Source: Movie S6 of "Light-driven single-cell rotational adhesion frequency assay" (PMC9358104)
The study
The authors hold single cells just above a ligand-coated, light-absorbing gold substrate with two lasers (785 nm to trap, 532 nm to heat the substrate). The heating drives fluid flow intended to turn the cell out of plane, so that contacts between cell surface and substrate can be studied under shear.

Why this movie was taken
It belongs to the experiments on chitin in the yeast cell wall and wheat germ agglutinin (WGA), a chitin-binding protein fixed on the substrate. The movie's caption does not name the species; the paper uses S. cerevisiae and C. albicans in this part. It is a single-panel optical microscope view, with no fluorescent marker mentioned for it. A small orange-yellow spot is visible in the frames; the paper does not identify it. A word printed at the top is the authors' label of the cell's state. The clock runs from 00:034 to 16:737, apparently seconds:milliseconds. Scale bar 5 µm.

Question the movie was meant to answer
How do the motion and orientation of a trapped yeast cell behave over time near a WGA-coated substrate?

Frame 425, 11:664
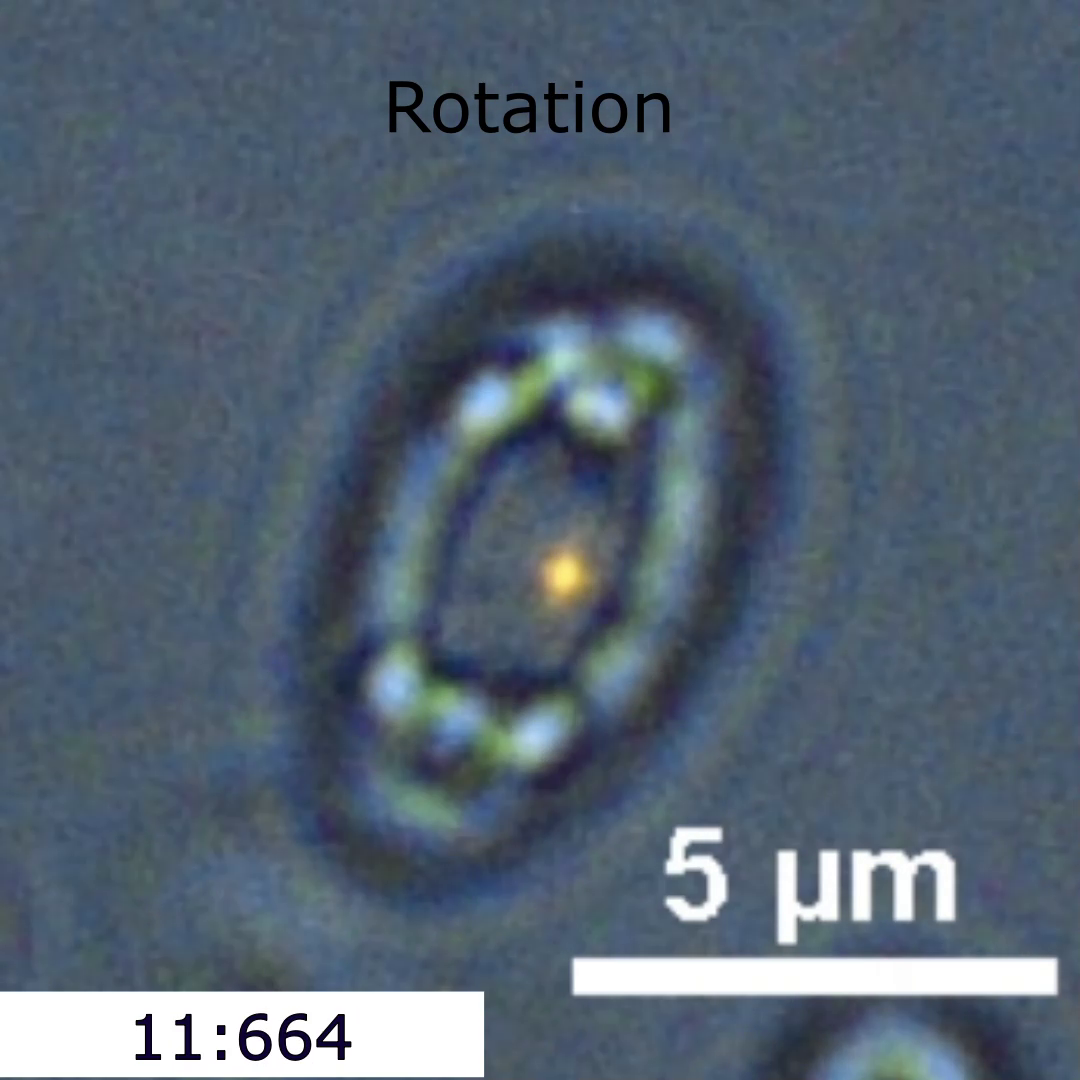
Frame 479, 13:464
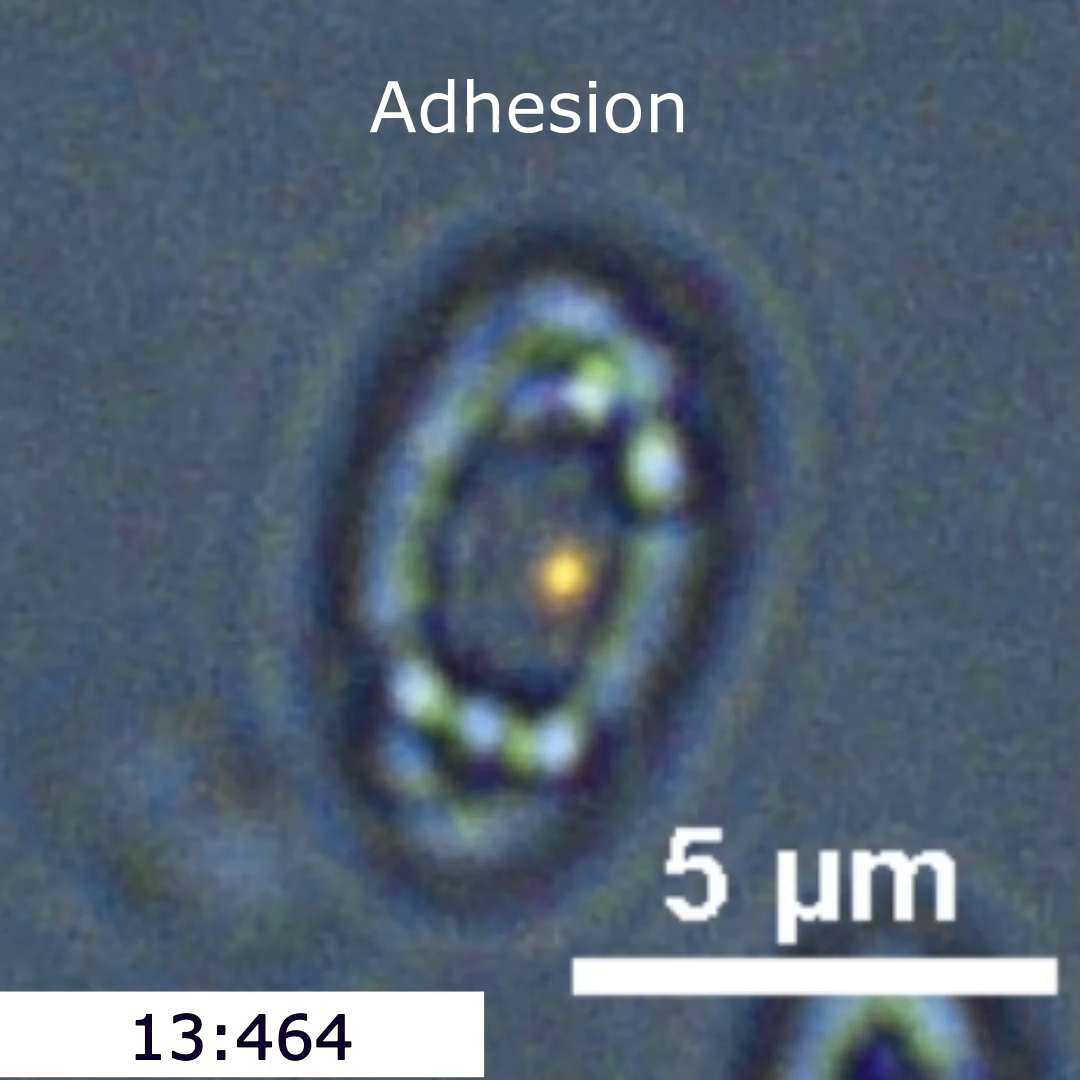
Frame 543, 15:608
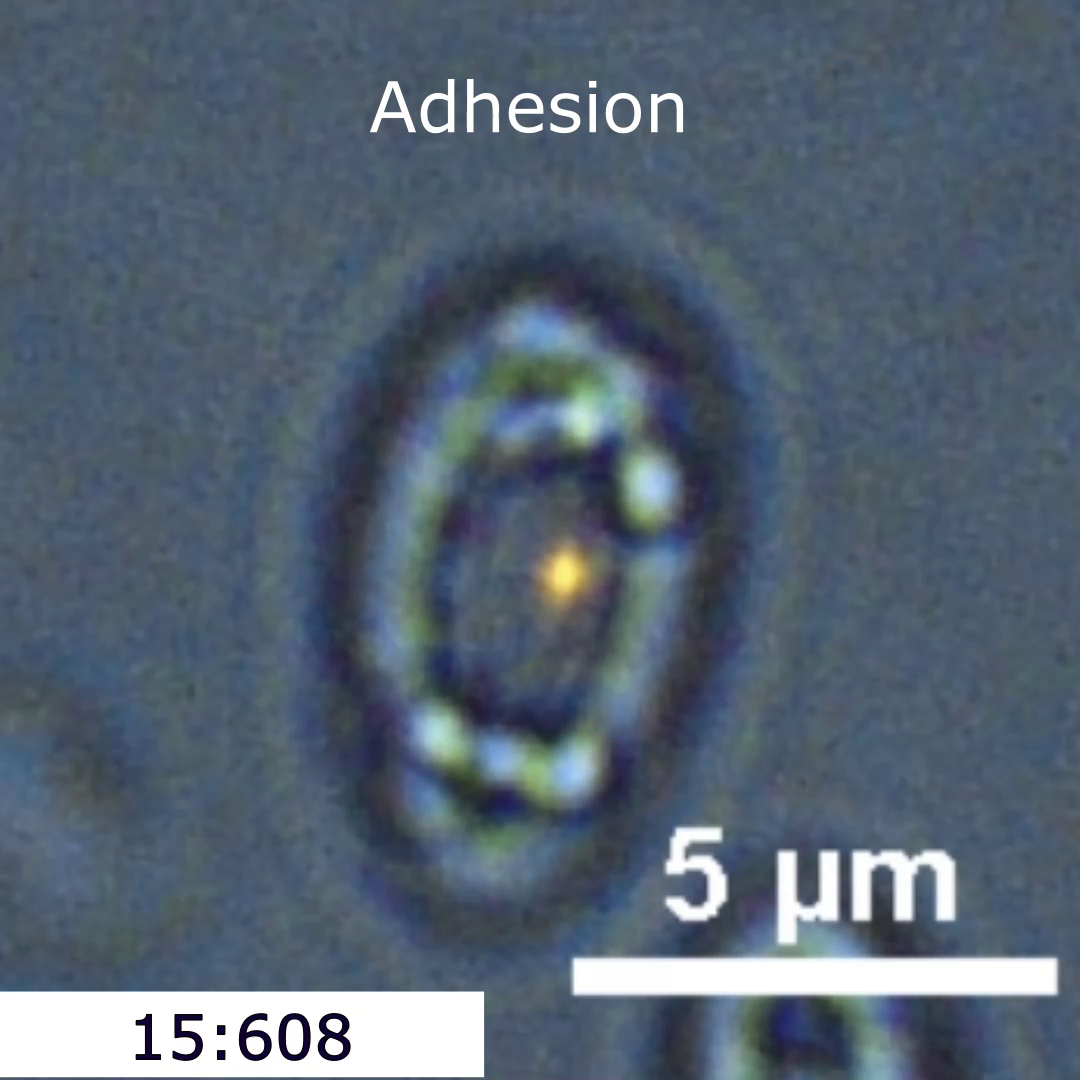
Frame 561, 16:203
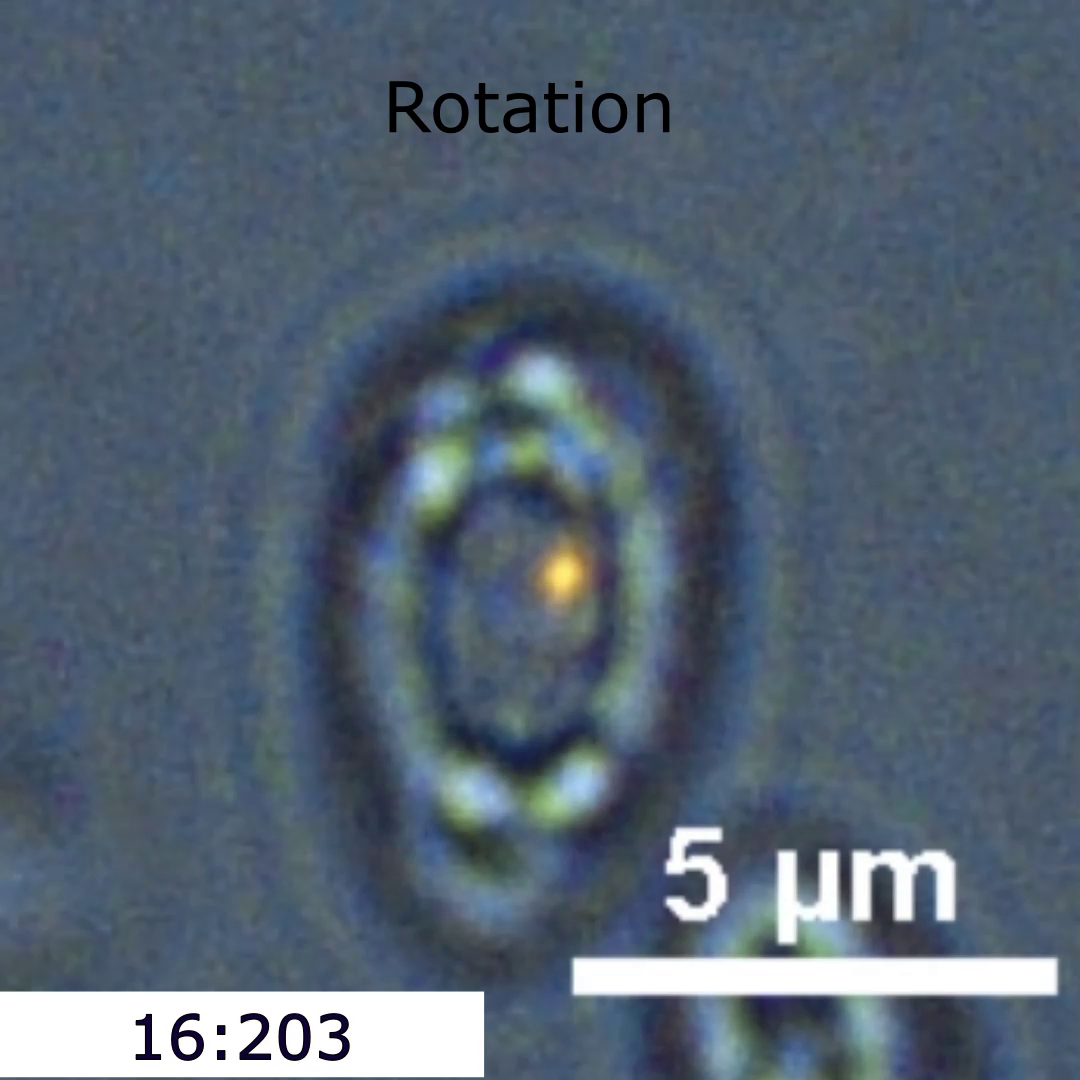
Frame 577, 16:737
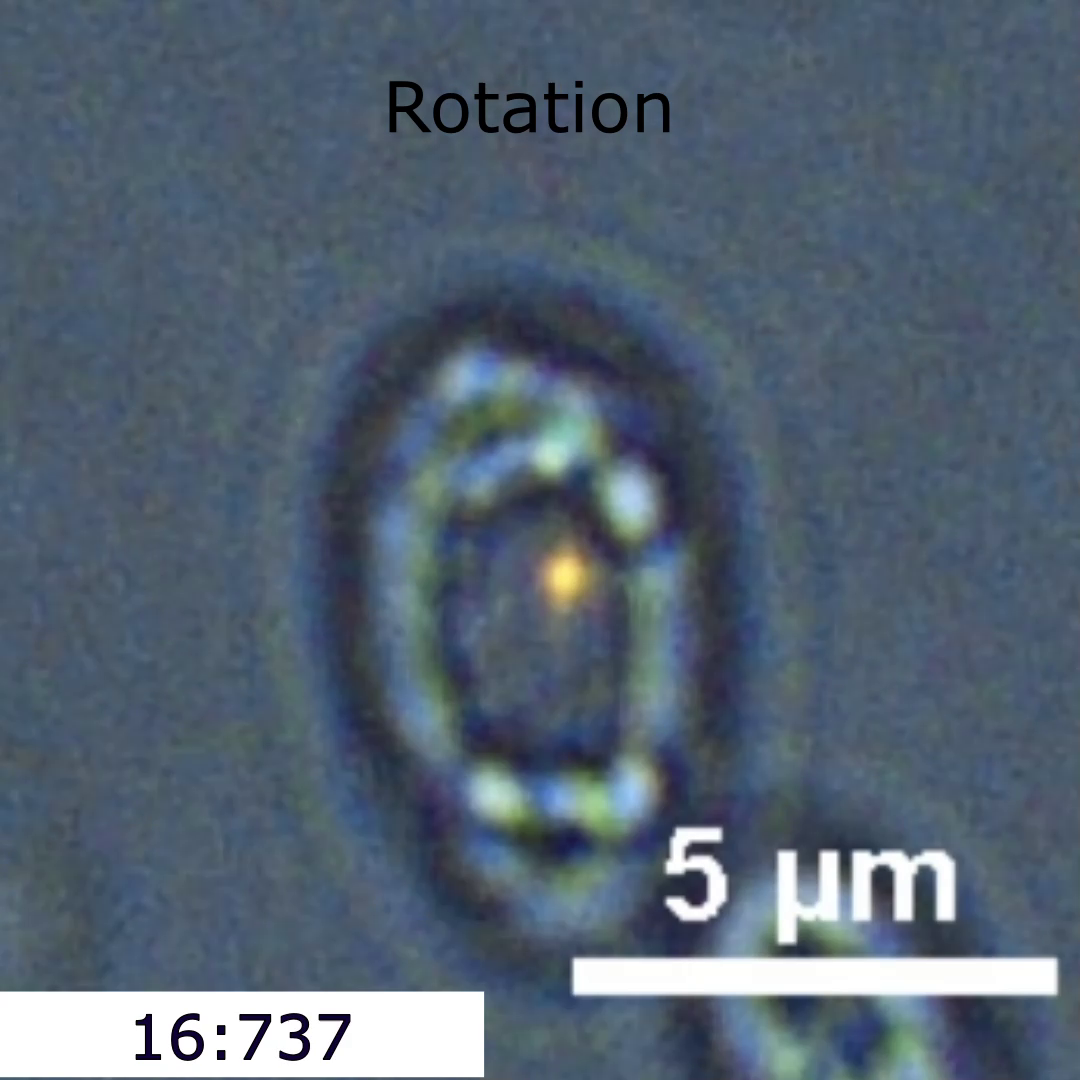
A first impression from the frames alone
Two resting positions about 20° apart: a stepwise slip too long to be the stretch of single bonds. The frames show the cell resting on the usual face at 12:43, slipping forward in the roll direction, and resting again with the granules at the narrower end in a row of three to 13:464. It passes the same second position at 15:608. With a cell half-width of about 2 to 2.5 µm, a 20° roll moves roughly 0.7 to 0.9 µm of wall past the substrate, if the cell does not translate. Protein–sugar bonds span nanometres, so the step implies one of three things: rebinding across a patch of that size, a long flexible wall polymer or tether, or rolling about the contact. A patch near 1 µm would be of the order of a bud scar, though no scar is visible.

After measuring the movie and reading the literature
Stuck yeast cell slips and catches again
In one of four "adhesion" periods, a trapped yeast cell let go, turned about 17 to 21 degrees almost in place in about 0.15 second and stuck again; one of six holds of a cell on a different sugar-binding coating shows a similar step, so a step alone need not mark a bud scar.

Three tests are missing and come first: chitin staining of this cell, imaging of the contact, and a movie over a GlcNAc-blocked surface. None can be made from these files, so the cause of the step is inferred.

A yeast cell held over a WGA-coated surface rolls about its long axis and stops now and then. The first reader saw it stop at two faces about 20 degrees apart and asked whether that step measures a sticky patch the size of a bud scar.

With drift and in-plane turning removed, the step is real, in 1 of 4 holds. In the third hold the cell is still for seven frames, turns forward 17 to 21 degrees over about five, and is still for about 24 more. Centroid jitter is 3-8 nm in both rests against 15-23 nm when free, so both are true holds. The centre moves only 0.07 um, so the cell did not roll along the surface; its wall slid past by perhaps 0.5 to 0.8 um, far beyond a lectin-sugar bond, as the reader argued.

The rest weakens. At 15:608 the cell passes the second angle without stopping. Nor are there just two resting angles: stops spread from about -8 to +3 degrees, with slowing near -12 and one rest at +20 to +23. Two free turns crossed these angles at normal speed, which argues against a trap-preferred angle.

In the ConA movie, whose receptor the paper calls uniform, 1 of 6 holds also turns forward and catches again, by about 16-18 degrees. The match is imperfect: calibration scatter is as large as the step, the centre moves about 0.15 um, and the cell turns in plane as well. It shows that a step can occur without a bud scar, not that a scar plays no part here. All four WGA holds begin near one face, while ConA holds are spread out, which fits the authors' scar account of where holds begin.

The best account is ordinary stick-slip: loosen, slide, catch. The slip and the two rests are seen; bond breaking and rebinding are inferred. A taut tether is not excluded, and slow drift in one ConA hold counts against purely abrupt slip.

The text read mentions stops at specific orientations but no step within a hold. The movie labels the third hold as one event, and Fig 3b may contain the ConA step. The nearest paper opened maps dwell against roll angle in leukocytes. What is left as new is one in-place slip in one WGA cell, with a likely parallel on ConA.

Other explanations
1. Micrometre-sized chitin patch or bud scar caught at two points: about 15% as the specific cause. For: 4 of 4 WGA holds begin near one face, whereas ConA holds are spread round the cell. Against: no scar visible, graded angles, and a step on ConA. The ConA step shows that a scar is not needed; it does not show that none is present here.
2. Rolling about the contact or translation: below 5%. Centroid moves 0.07 um against 0.5-0.8 um needed.
3. Long flexible tether: about 10%. The step is abrupt and the second rest as tight as the first, but a tether drawn taut, and slip at half speed, are not excluded; slow drift occurs in ConA hold 4.
4. Trap-preferred roll angles: about 10%. Two free turns before hold 1 cross these angles at normal speed, 2-4 frames per 20 deg against 2.5 expected; S4 shows no pauses, but it is another cell, read every third frame, with its surface not stated. The laser could still bias where a bound cell settles.
5. Splice or registration error: below 2%. The step spans several frames and is visible in raw frames with a continuous clock.

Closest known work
Nearest opened: PMC5349612 (passages read). Rotation tracking of 30 rolling HL-60 leukocytes maps dwell time against roll angle; sticky patches recur every turn and span 1/12 to 5/12 of the circumference. Same: internal markers give roll angle and dwell depends on face. Different: leukocytes that translate while rolling. Left as new: a nearly in-place slip between two rests in a yeast hold scored as one adhesion.
PMC6707306 (passages read): C. albicans rolls before firm attachment; no roll angle or step in the passages read.
Seen in search only, not opened: PMC2787012 (simulated motion of receptor-coated spheres in shear), PMC8280113 (leukaemic cell rolling; both), PMC5752937 (influenza C virus motility by receptor exchange).
Searches found no paper on steps within a hold for yeast on WGA or ConA; only open papers, by title and abstract, were searched.

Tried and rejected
Ellipse-only tracking failed after frame 435, when a neighbouring cell touched the mask; template registration replaced it, and its fit weakens after frame 550. A pivot point per hold was computed but not used. Two fixed angles: rejected by the spread of rests. Rolling: rejected by the centroid. A pause at 15:608: not found. S2 and S7: no usable test. A first draft called the ConA comparison decisive and gave the novel case 0.4; both were lowered because only 2 of 10 holds step and the ConA calibration is coarse.

